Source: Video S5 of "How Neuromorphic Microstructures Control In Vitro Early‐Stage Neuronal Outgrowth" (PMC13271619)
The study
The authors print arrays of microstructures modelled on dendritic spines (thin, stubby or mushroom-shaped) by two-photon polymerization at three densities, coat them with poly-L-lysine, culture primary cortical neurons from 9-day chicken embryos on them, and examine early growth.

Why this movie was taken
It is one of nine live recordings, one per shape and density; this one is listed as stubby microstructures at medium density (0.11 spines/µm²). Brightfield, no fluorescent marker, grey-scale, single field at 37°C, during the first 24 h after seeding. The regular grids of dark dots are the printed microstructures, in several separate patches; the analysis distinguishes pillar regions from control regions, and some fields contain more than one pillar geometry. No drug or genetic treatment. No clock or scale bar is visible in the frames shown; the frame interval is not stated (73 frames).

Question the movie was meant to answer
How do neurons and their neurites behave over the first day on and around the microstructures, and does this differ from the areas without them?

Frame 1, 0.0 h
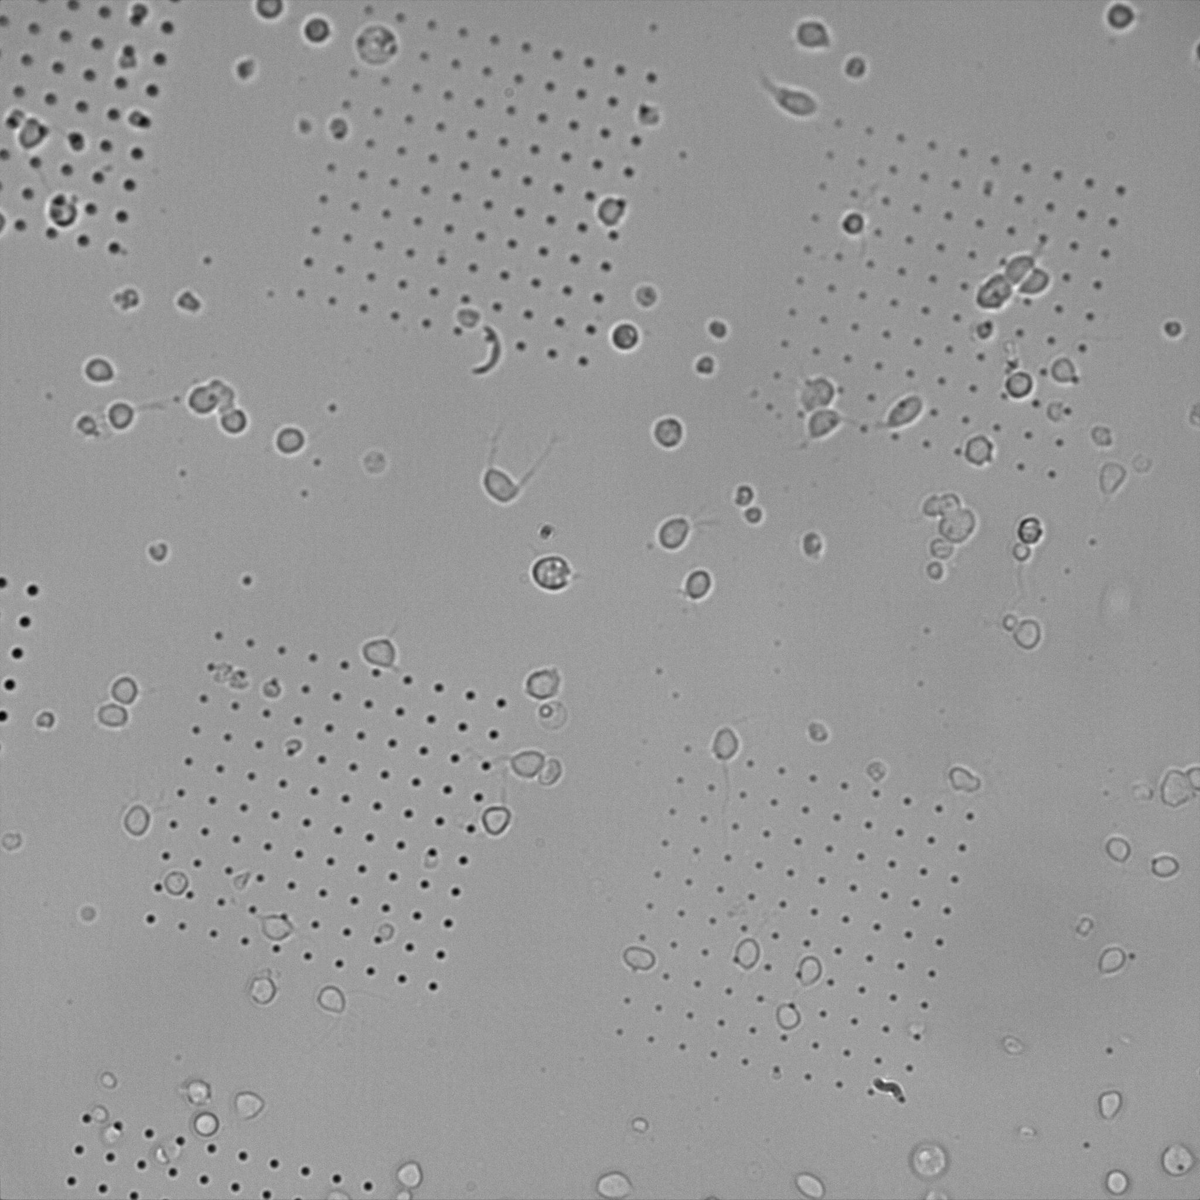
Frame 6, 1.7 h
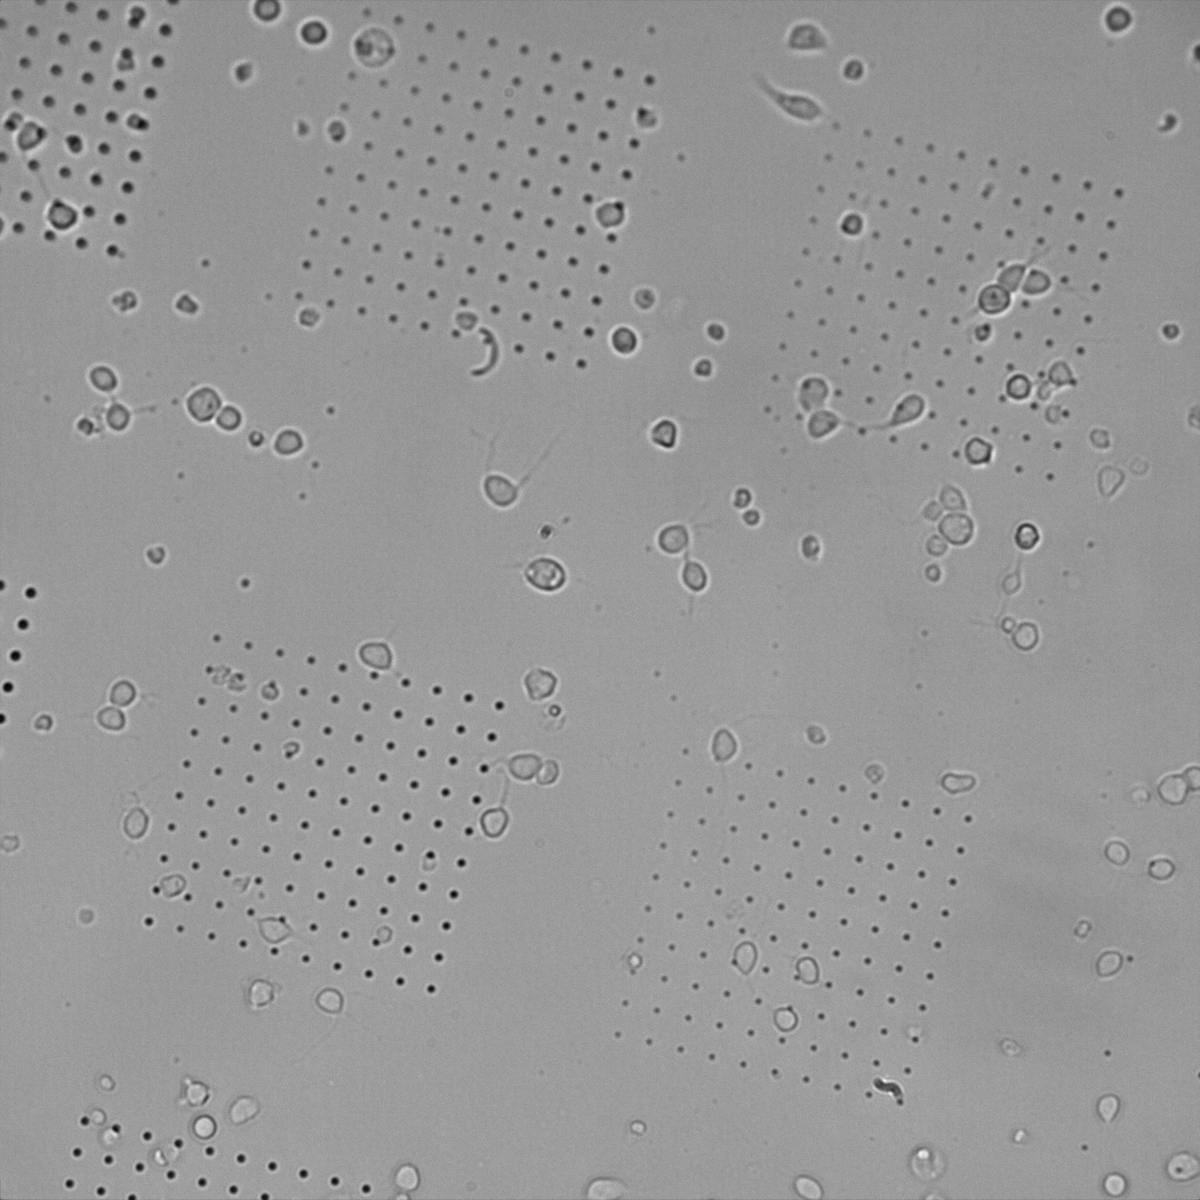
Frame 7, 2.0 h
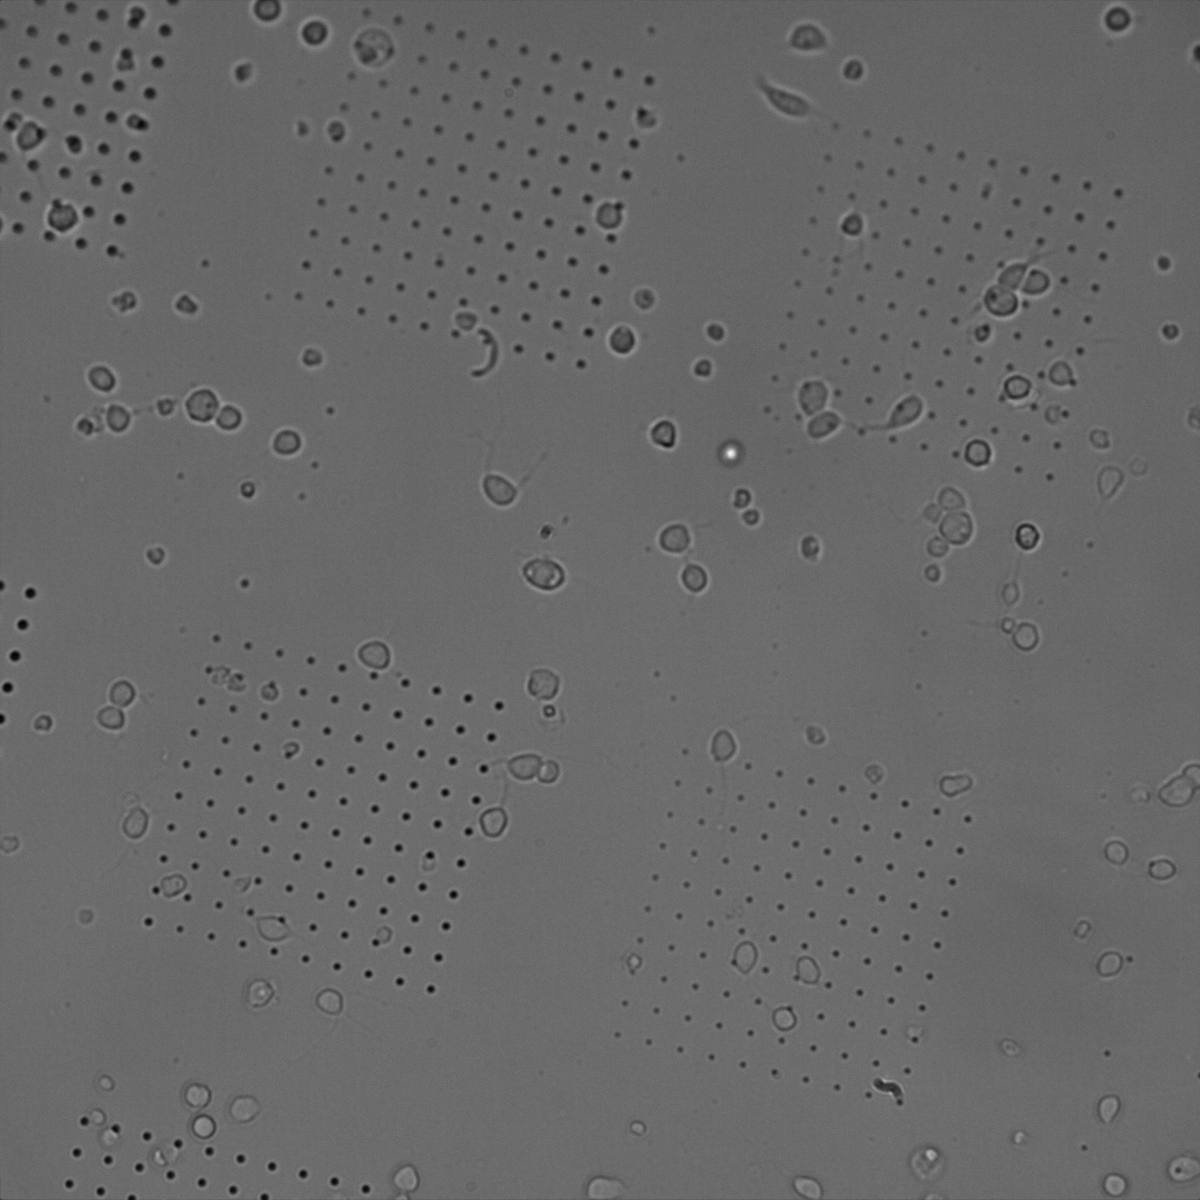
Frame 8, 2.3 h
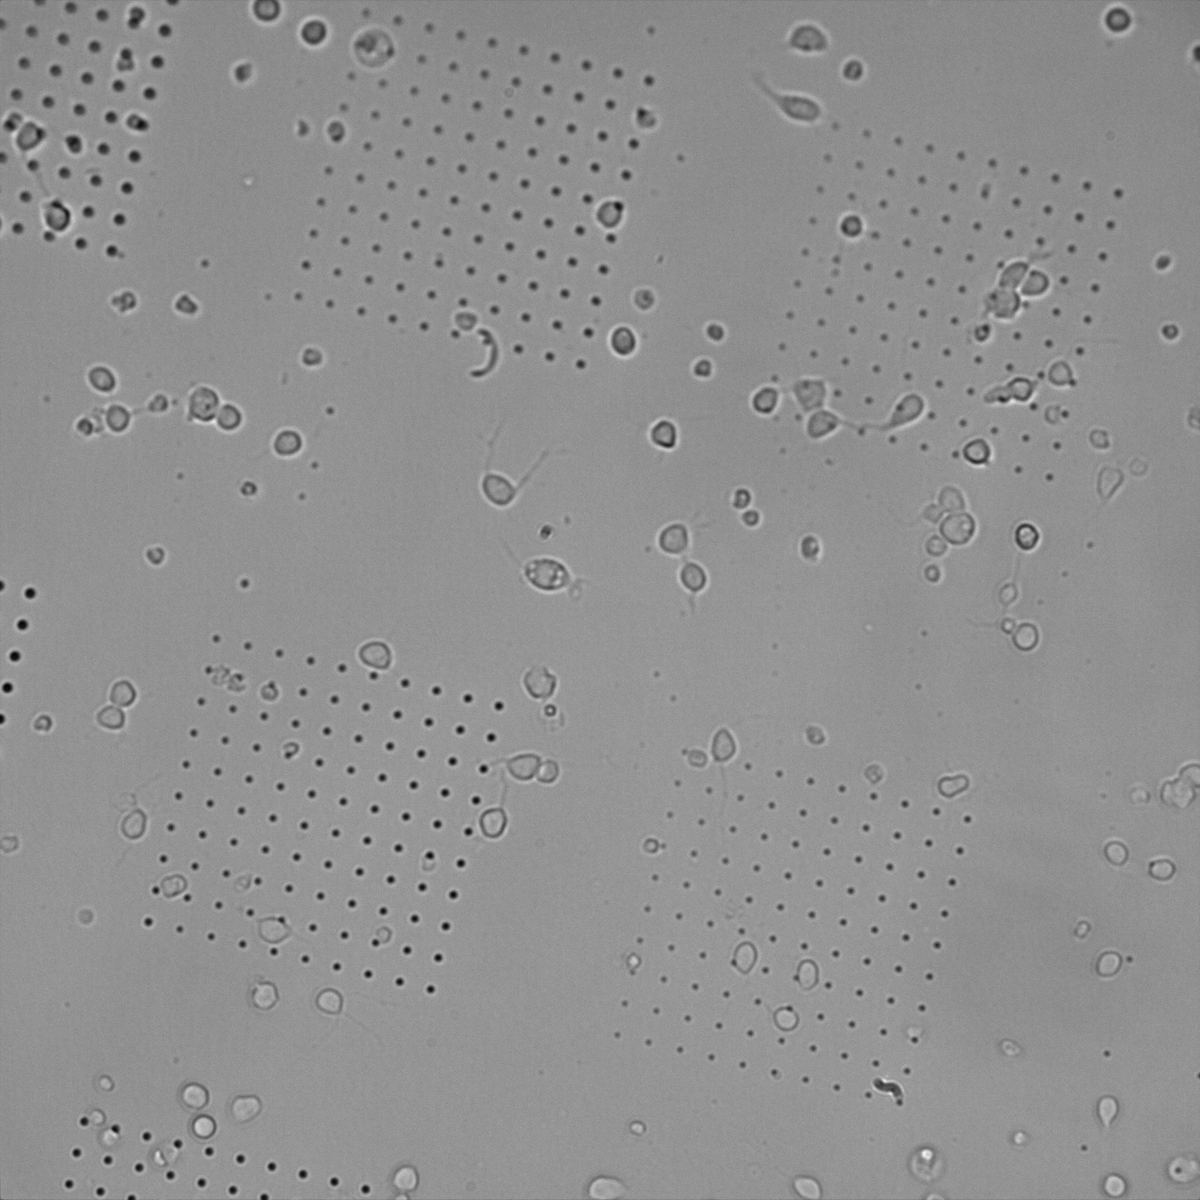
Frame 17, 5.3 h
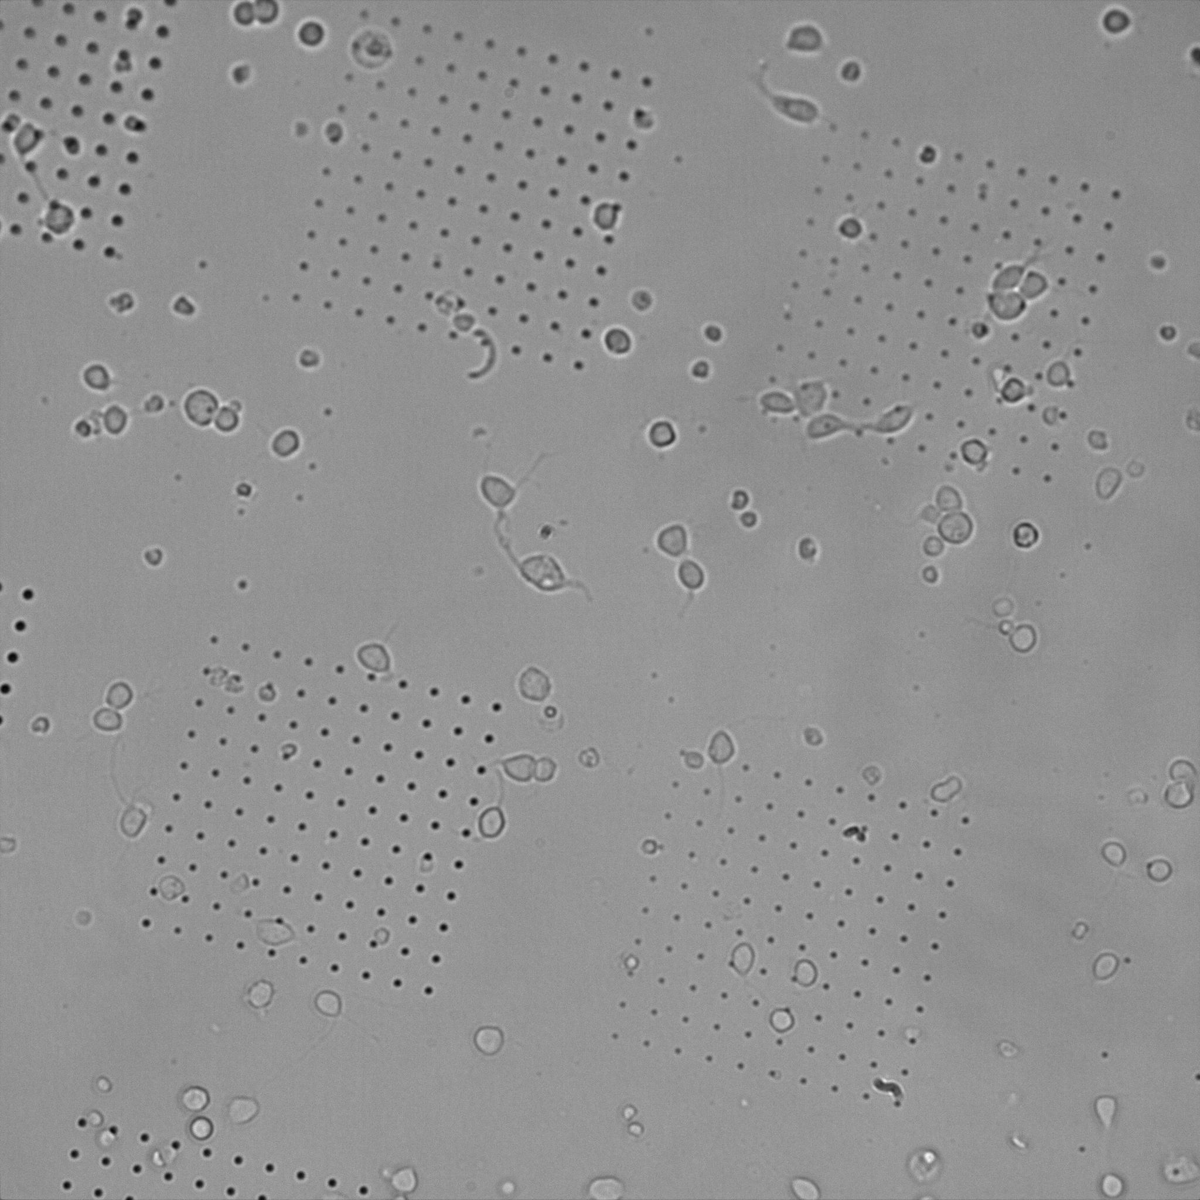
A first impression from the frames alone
Pillar spacing looks too wide for the listed 0.11 spines per square micrometre. Seen: neighbouring dots stand about one soma width or slightly more apart. From arithmetic, 0.11 per square micrometre on a square grid means about 3 micrometres between centres. Neuronal somata are known to be clearly larger than that, so a one-soma pitch implies a much lower density. The file number already fails to match the caption. Possible explanations are a mislabelled movie, unresolved pillars between the visible dots, or a different definition of density. This matters because guidance depends strongly on pitch.

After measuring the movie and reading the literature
Pillar spacing is right; printed density is wrong
The pillars in this movie stand about 10 micrometres apart, as the paper's own supplementary table says they should, so the "0.11 per square micrometre" in the text overstates their true density about ten-fold and is probably a count along one line given the wrong unit.

Not tested: how the authors computed their densities, whether these pillars are stubby, and any effect on their results. The supplement's pictures could not be displayed.

The first reader noticed that the pillars look too far apart for the listed density. That is correct, but the pillars are where the authors meant them to be; the density figure fails.

In 4 of 4 fitted arrays the dots form square lattices, nominally 10 x 10, about 32.3 px apart in all three frames sampled. Sixteen cell bodies have a median diameter of 22 px, so the pitch is about 1.5 soma widths. A density of 0.11 per square micrometre would require a 3 um pitch and shrink these neurons to 2 um, which is not credible. Nor are pillars hiding between dots: averaged unit cells are flat between nodes in 4 of 4 arrays, while the same averaging recovers 9 of 9 sub-nodes in a dense array.

Other recordings calibrate the movie. High, medium and low arrays measure about 12.9, 32 and 97 px, a ratio of 4.01 : 10 : 29.97, against 4, 10 and 30 um in Table S1. The density label "medium" is therefore right. Printed figure bars agree only roughly, 10-20% off by eye, and those in Figure 3C do not agree for medium arrays; I think these bars are mislabelled.

True areal densities are 0.0625, 0.010 and 0.0011 per square micrometre; all three printed values, 0.28, 0.11 and 0.045, are too large by 4.5 to 40 times. Arrays carry 25, 10 and 4 pillars per side. Dividing by one length of 88-90 um returns three of three printed values. I infer a linear density given an areal unit. Against this, the dense array spans 96 um, and dividing by its own span gives 0.26, not 0.28. With three numbers and one fitted length, I put a linear count at about 80% and this exact recipe at 65%.

Table S1 lets a careful reader recover the geometry, so the practical harm is limited, but comparisons across studies by density would mislead. Earlier work on pillar beds reports spacing directly and finds growth-cone size already like flat surfaces at 2.4-5 um (PMC3681759), so 3 against 10 um is not a trivial difference. Lengths divided by pillars touched deserve rereading; I did not test that. Videos S4 and S7 share part of one field, so they are not separate evidence.

This is a reporting inconsistency in one paper, not new biology.

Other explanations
(1) Wrong density label on the movie. Against: 4 of 4 arrays have the medium pitch of Table S1, called P10 in the Figure S7 legend. Under 2%. Whether the shape is stubby was not tested. (2) Unresolved pillars. Against: flat cells in 4 of 4 arrays, with a working positive control; SEM panels show bare substrate. Under 1%. (3) Plain 1/pitch: 0.25, 0.10, 0.033. Right order, but misses all three beyond rounding. It is also a linear count; about 15% if rounded estimates or edge effects entered. (4) Some other unstated definition, per cell or per contacted area. Not excluded; the text says "number of structures per unit area". About 15-20%. (5) Wrong magnification. Against: the ratio and soma arguments need no scale; about 1%.

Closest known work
PMC13271619 (source; opened): gives both the pitch and the conflicting density, without reconciling them. PMC3681759 (opened at passages): hippocampal neurons on micron-sized pillars, described by diameter and spacing (0.6-15 um), not by density; growth-cone size differs from flat below 2 um but is similar to flat at 2.4-5 um. Same question, different cells and pillars, and no density-unit issue; it shows why spacing must be stated correctly. PMC8468246 (opened at passages): biological spine density review; passages read gave no unit convention. PMC10456646 and PMC10701984: seen as search openings only. A search for a correction returned none. What is left as new: the numerical conflict and its likely origin in this one paper.

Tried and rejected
Rejected by test: hidden pillars, wrong density label, plain 1/pitch as an exact match, each array's own span as divisor (misses 0.28). Failed measurements: automatic fits of two low arrays (98.6 and 102.8 px, wrong angles, no node contrast) replaced by hand-seeded centroids, which assume the lattice angle and index spacing; S8 dense fit gave a plausible pitch but a blurred, off-node cell; S2 lower-right array inverted (node -2.9) though its pitch was 32.3 px. A first slow fit returned nothing; one view of an unopened movie failed.

